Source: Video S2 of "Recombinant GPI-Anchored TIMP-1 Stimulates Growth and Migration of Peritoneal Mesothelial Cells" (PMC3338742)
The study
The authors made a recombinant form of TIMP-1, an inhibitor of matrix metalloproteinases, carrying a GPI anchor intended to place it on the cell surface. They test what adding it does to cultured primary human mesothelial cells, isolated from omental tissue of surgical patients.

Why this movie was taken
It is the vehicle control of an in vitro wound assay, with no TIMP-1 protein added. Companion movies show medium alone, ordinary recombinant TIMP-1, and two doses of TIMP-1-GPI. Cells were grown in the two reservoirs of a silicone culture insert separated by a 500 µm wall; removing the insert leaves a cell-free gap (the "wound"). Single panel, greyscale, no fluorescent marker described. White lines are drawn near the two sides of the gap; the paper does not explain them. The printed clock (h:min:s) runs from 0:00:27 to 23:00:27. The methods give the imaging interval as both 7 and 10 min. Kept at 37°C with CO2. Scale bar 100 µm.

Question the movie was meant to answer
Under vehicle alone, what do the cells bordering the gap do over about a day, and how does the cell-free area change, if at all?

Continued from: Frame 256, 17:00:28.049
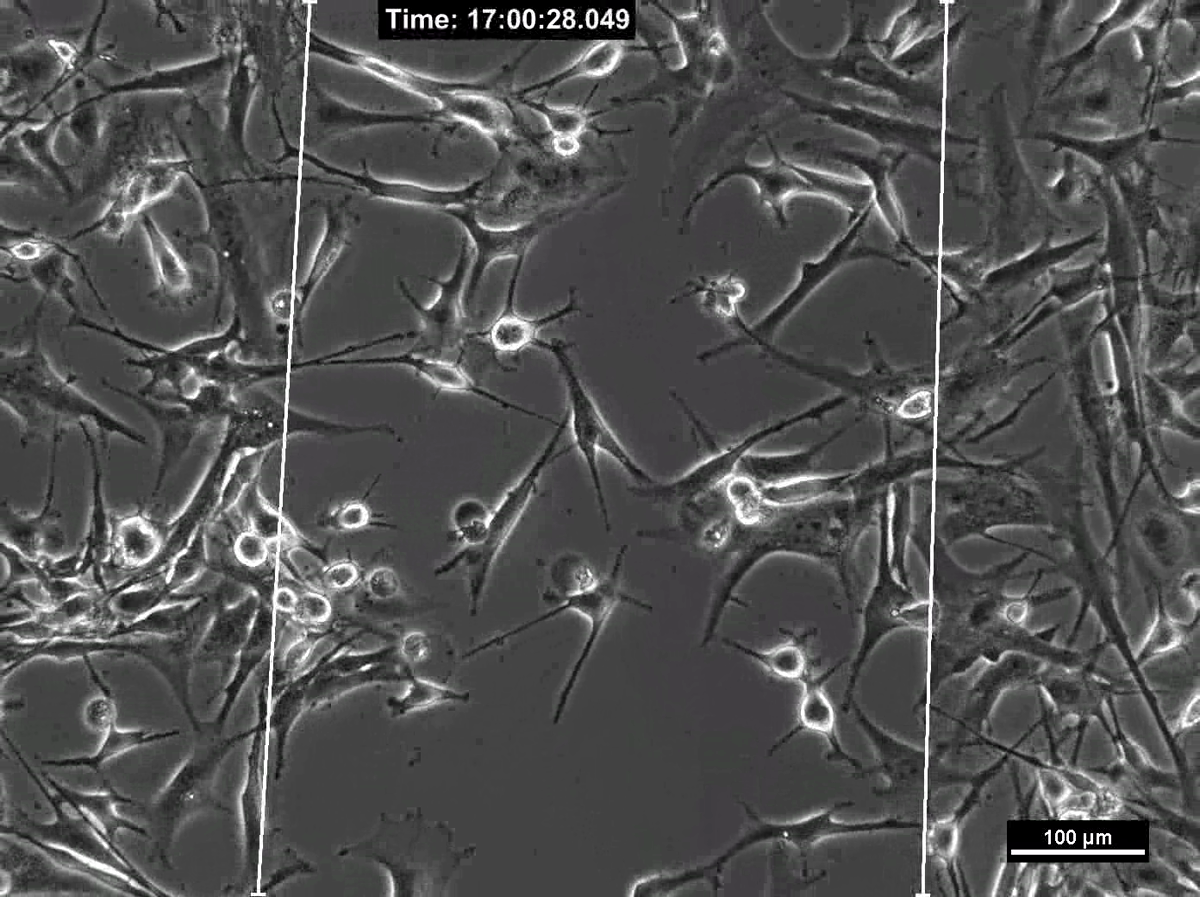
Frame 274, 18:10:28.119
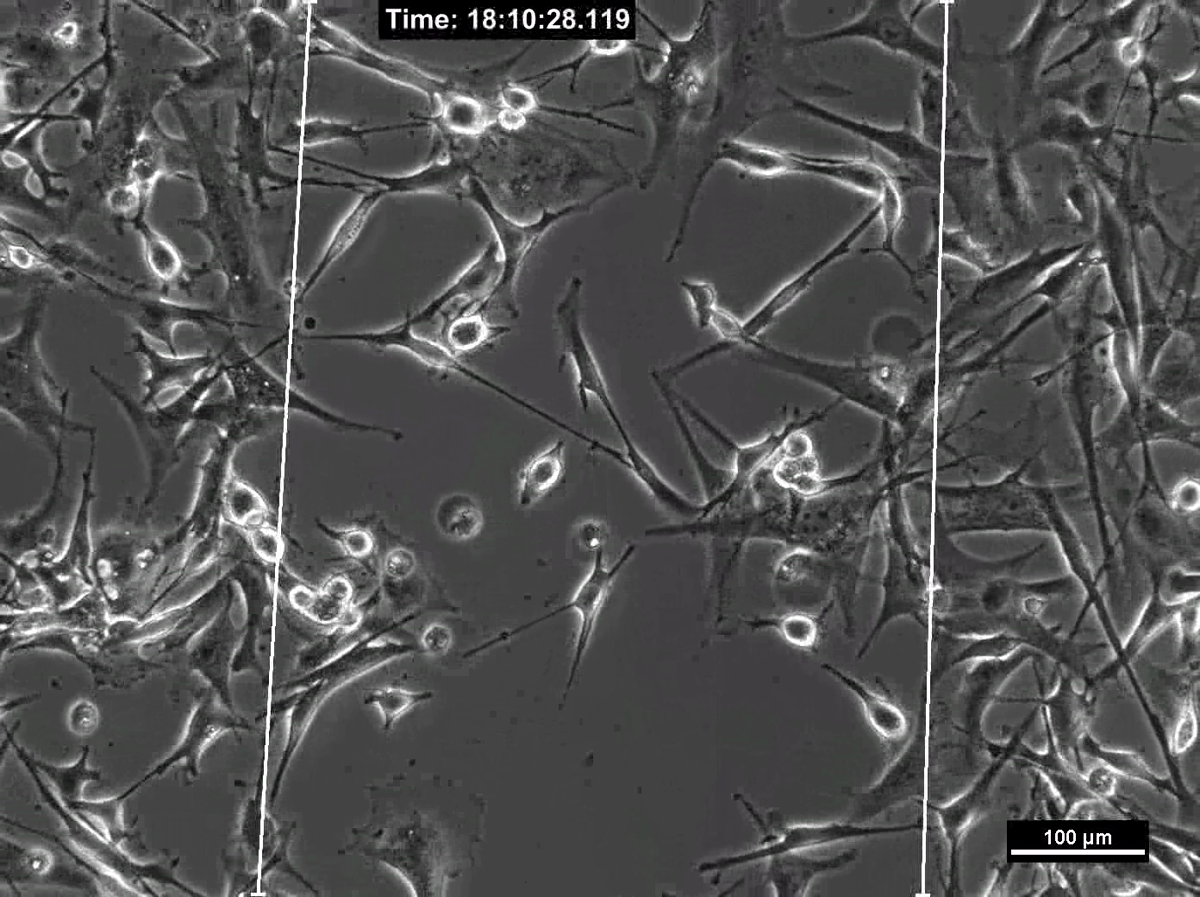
The cells now hold the middle bridge more directly and under load, which suggests firmer adhesion than in the failed first bridge. The far-side front draws back about 45 µm, yet the branched cell's lower arm lengthens with it and stays in contact. A near-side spindle also extends its thin process about 60 µm to lie along that arm, making a near-continuous, still threadlike chain between borders. The branched cell thins into a spindle, while its former partner lets go and contracts from about 140 to 45 µm, mainly between 17:40 and 18:00.

Higher up, two broad, thin cells close to about 10 µm. In the wide lower gap, a cell from beyond the field spreads its lamellipodium inward.

Attrition continues: by 18:00, two more translucent swellings appear on the far side, suggesting membrane failure and death, although the cells of origin are uncertain. Of two adjoining rounded cells, one crawls away about 50 µm, trailing a tail; neither divides.

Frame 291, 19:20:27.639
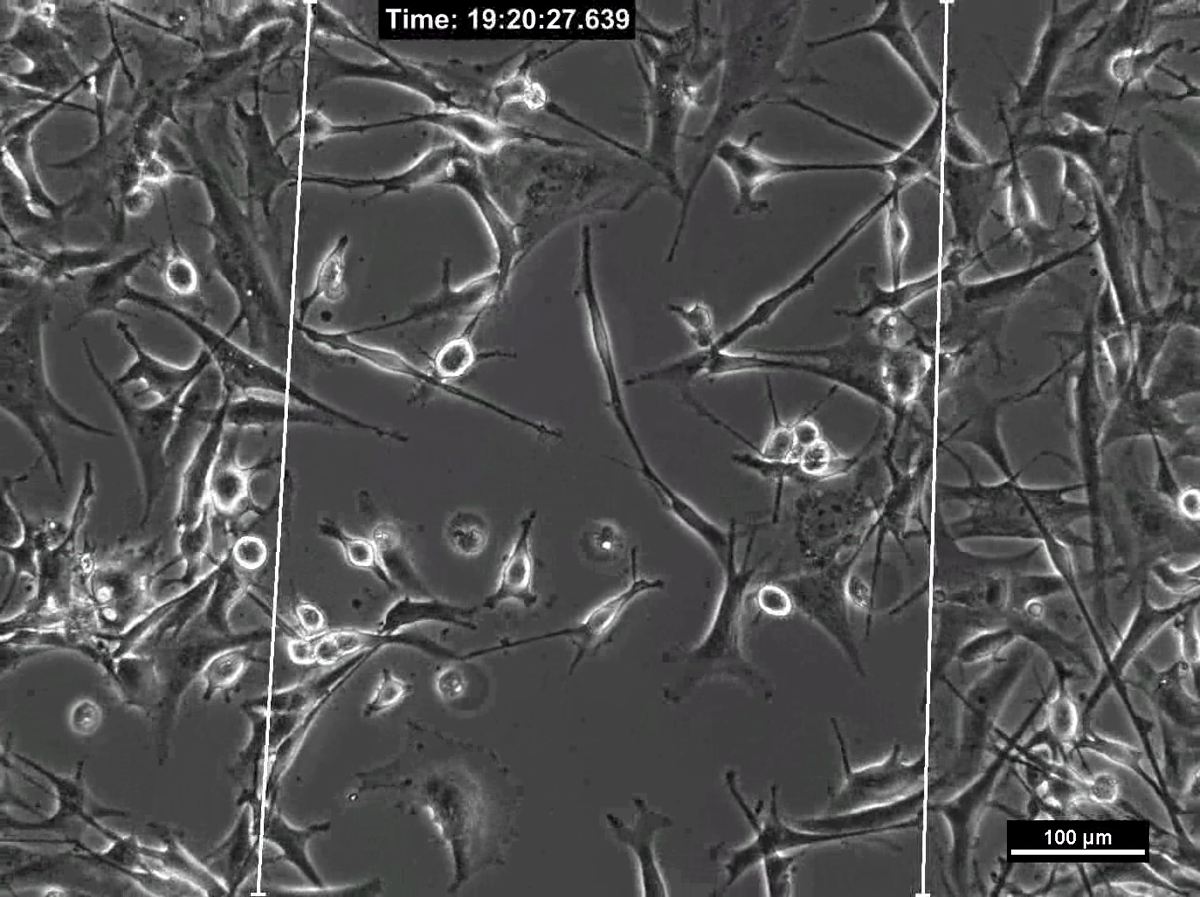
The cells lose the near-side half of the middle bridge, so the firmer adhesion I suggested did not hold at that end. The near-side spindle's process withdraws from the shared arm, mostly after 18:50, leaving roughly 40-50 µm bare. The other half persists: the mid-gap spindle keeps touching its far-side partner while that cell turns along the gap and spreads a new lamellipodium into the lower space.

Contact now shifts upward. The two broad, thin cells that were 10 µm apart touch or overlap, and the spindle's upper tip extends about 40 µm to reach or nearly reach one of them. Spread cells can offer more adhesive area than threads, though junctions remain unproven.

Lower down, a near-side process appears to meet a lone spindle's tail, and the cell from beyond the field pushes its lamella 30-40 µm inward, but much surface stays bare. The spindle's former partner crawls about 70 µm and re-elongates. A far-side cell rounds, then flattens from about 18:50, still undivided.

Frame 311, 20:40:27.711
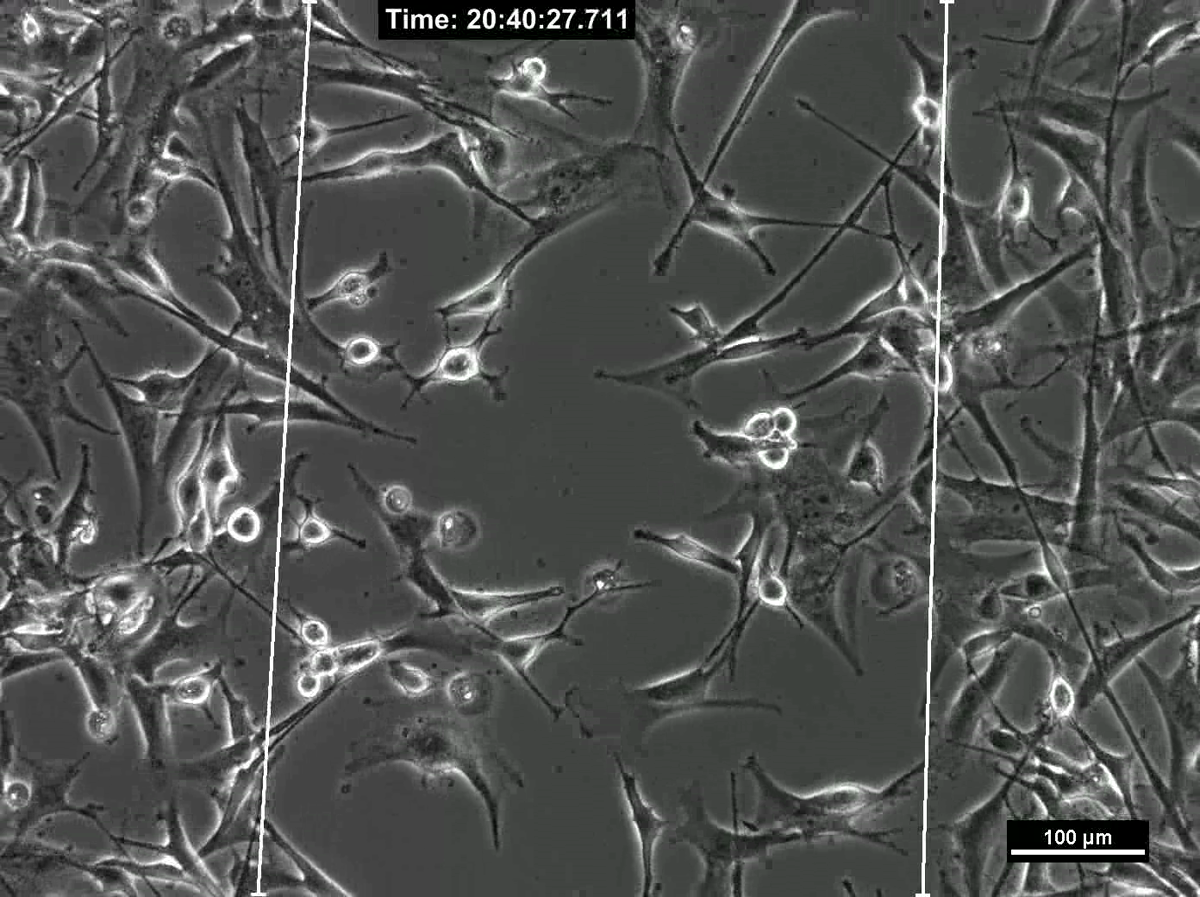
The cells lose the middle bridge from both sides, and what contact remains is in the upper gap. The near-side spindle collapses first, from about 200 to 65 µm by 19:30, then rounds. The mid-gap spindle keeps its length until 19:40. By 19:50 its upper end has let go and recoiled about 160 µm, and its body bunches to roughly 50 µm beside its far-side partner, which it still touches. Such fast recoil probably reflects actomyosin tension outlasting a few small tip adhesions.

Higher up, the two broad cells stay in contact. A branched far-side cell shifts about 50 µm toward them and meets their meeting point, so a thin chain now nearly spans the gap. A third broad cell narrows, though, uncovering surface beside it.

Lower down, near-side cells gather as the lone spindle backs about 50 µm into their group, while the far-side partner spreads sideways. Another far-side round cell swells into a translucent body, probably dying. No division is evident to replace such losses, and a large central area is bare again.

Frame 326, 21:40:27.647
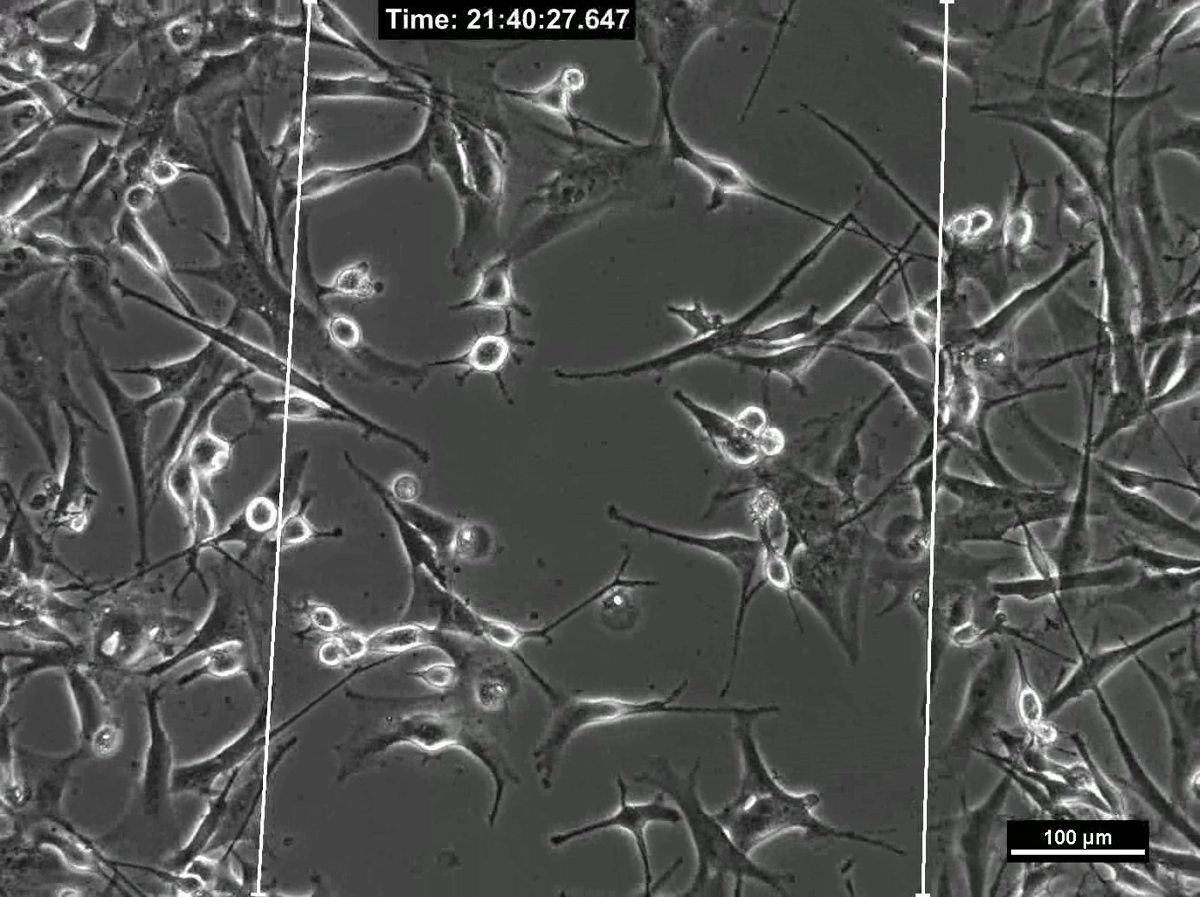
The cells reconnect lower down while keeping the thin upper chain, so contacts multiply without covering more surface. In the upper gap the branched far-side cell withdraws its upper and lower arms, leaving a detached strand, and becomes a spindle stretched between a broad cell and the far-side processes. Loss of competing anchors probably lets tension align it.

Just below, a far-side tip gains about 30 µm and a compact near-side cell shifts about 20 µm, narrowing that space to roughly 30 µm.

In the lower gap, a far-side cell narrows into a spindle, crosses toward the near-side group and meets its process by 21:20. Its rear touches a cell that has released much of its far-border hold, so this chain is also precarious.

Behind the near border, a bulging cell flattens within 20 minutes, probably re-spreading. At the far border, the cell that had rounded up at 20:40 moves about 80 µm and becomes a smooth sphere by 21:10. It then pinches into an even figure-eight at 21:30 and forms two touching lobes by 21:40. Symmetric cleavage within 10 minutes, after nearly an hour of rounding, makes this a probable division, although chromosomes are not visible here.

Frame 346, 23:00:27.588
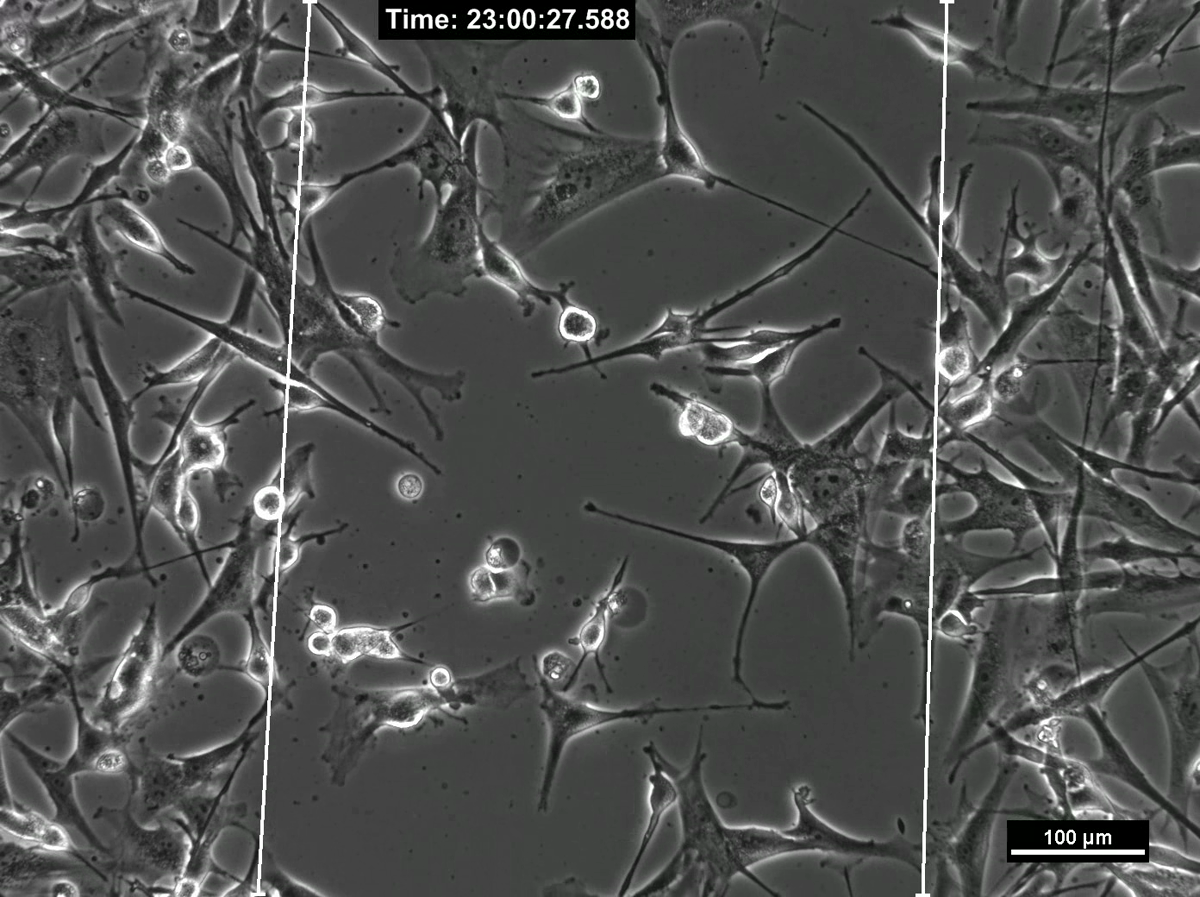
The cells end the day with more connections across the gap but less ground covered, and no continuous sheet. The compact near-side cell, still rounded, crawls or is towed about 65-70 µm. From about 22:20 it lies against or very near a far-side process, while the cell behind it elongates. This chain closes the 30 µm space, and the upper chain persists.

In the lower gap, the branched far-side cell's process reaches a spindle's thread by about 22:20, replacing that spindle's former partner, which withdraws. Meanwhile the near-side group breaks up: one spindle loses its lower link around 22:30 and collapses between 22:40 and 22:50 beside a translucent body, probably through tension and failing adhesion. The centre reopens to over 100 µm, and roughly half of the former gap is bare, against about 42% at mid-movie.

The pair at the far border flattens from about 22:10, and elongated cells lie there by 22:50, as re-spreading daughters would, although overlap prevents following each one. A lobed mass nearer the gap centre turns granular, favouring death there. Over 23 hours, vehicle-treated cells migrate persistently but hold ground poorly, leaving the gap partly bridged and unclosed. Only the companion movies can show whether vehicle contributes.

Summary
Human mesothelial cells freed from a barrier move into empty substrate by protruding, gripping and pulling their bodies forward, but here they do so mostly alone or in loose chains. At 0:00 the gap is about 480-500 µm wide and about 96% of it is bare. By 0:50 near-side cells extend broad lamellipodia, and the fastest early fronts advance about 45-50 µm/h. Meanwhile cells behind both borders narrow or round up, conspicuously by 2:20, and bare patches open there; many areas are again occupied by spread or spindle-shaped cells by 11:40. A first thread reaches or nearly reaches the other side around 9:10 and has parted by 10:10. By 11:40 the upper gap is only 50-70 µm wide in places. A mid-gap chain forms around 16:20, loses its near-side half by 19:20 and recoils by 19:50. Cells also die: one blebs at 8:10, clear swollen bodies appear from 8:20-10:30, and they accumulate after 17:00. At 23:00 thin chains cross the upper gap, while about half of it is bare. Probably, actomyosin tension repeatedly outlasts weak tip adhesions and contacts between cells, so cells gain ground but rarely hold it.

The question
Under vehicle alone, border cells migrate in, stretch, change partners, retract and sometimes round up, without forming a continuous advancing sheet. The cell-free share of the gap falls from about 96% to about 43% by 11:40, stays near 41-46% until about 21:40, then rises to about 51% at 23:00 (each value shifts by about 5 points with the detection threshold, the trend does not). The gap is partly bridged but not closed. Cells entering from beyond the field contribute, and only one probable division was seen (21:30), so migration and reshaping appear to dominate. The movie alone cannot show what vehicle or TIMP-1-GPI does. In the medium-only companion, cells also round up and more than half the gap is bare at 23:00, so vehicle is not obviously to blame; in the higher-dose TIMP-1-GPI companion only about 10-20% is bare. These are single fields with different gap widths, so replicates are needed.

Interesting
First, many cells behind the borders round up within about two hours, and some tracked rounded cells later re-spread. This could be a reversible stress or adhesion response to insert removal, medium or imaging; similar rounding in medium alone argues against vehicle as the only cause. I am confident of the rounding, unsure of the cause. Compare unilluminated fields, and image paxillin and actin with ROCK inhibition.

Second, bridges and long protrusions fail abruptly after long pauses, as at 12:40-12:50 and 19:40-19:50, when one end recoils about 160 µm within 10 minutes. Adhesions or junctions may be too weak for the tension they carry, perhaps in a partly mesenchymal state. Confidence in the recoil is high, in the mechanism moderate. Test with traction force microscopy, low-dose blebbistatin and cadherin and vinculin imaging.

Third, one near-border cell blebs at 8:10 and becomes a clear, swollen sphere by 10:30, the order expected when uncleared apoptotic cells go on to secondary necrosis (PMC5216131). Similar swellings are common after 17:00, with only one probable division to offset them, so death may limit closure. I am fairly sure they are dying. Propidium iodide with annexin V would test death; a histone reporter or EdU would test proliferation.

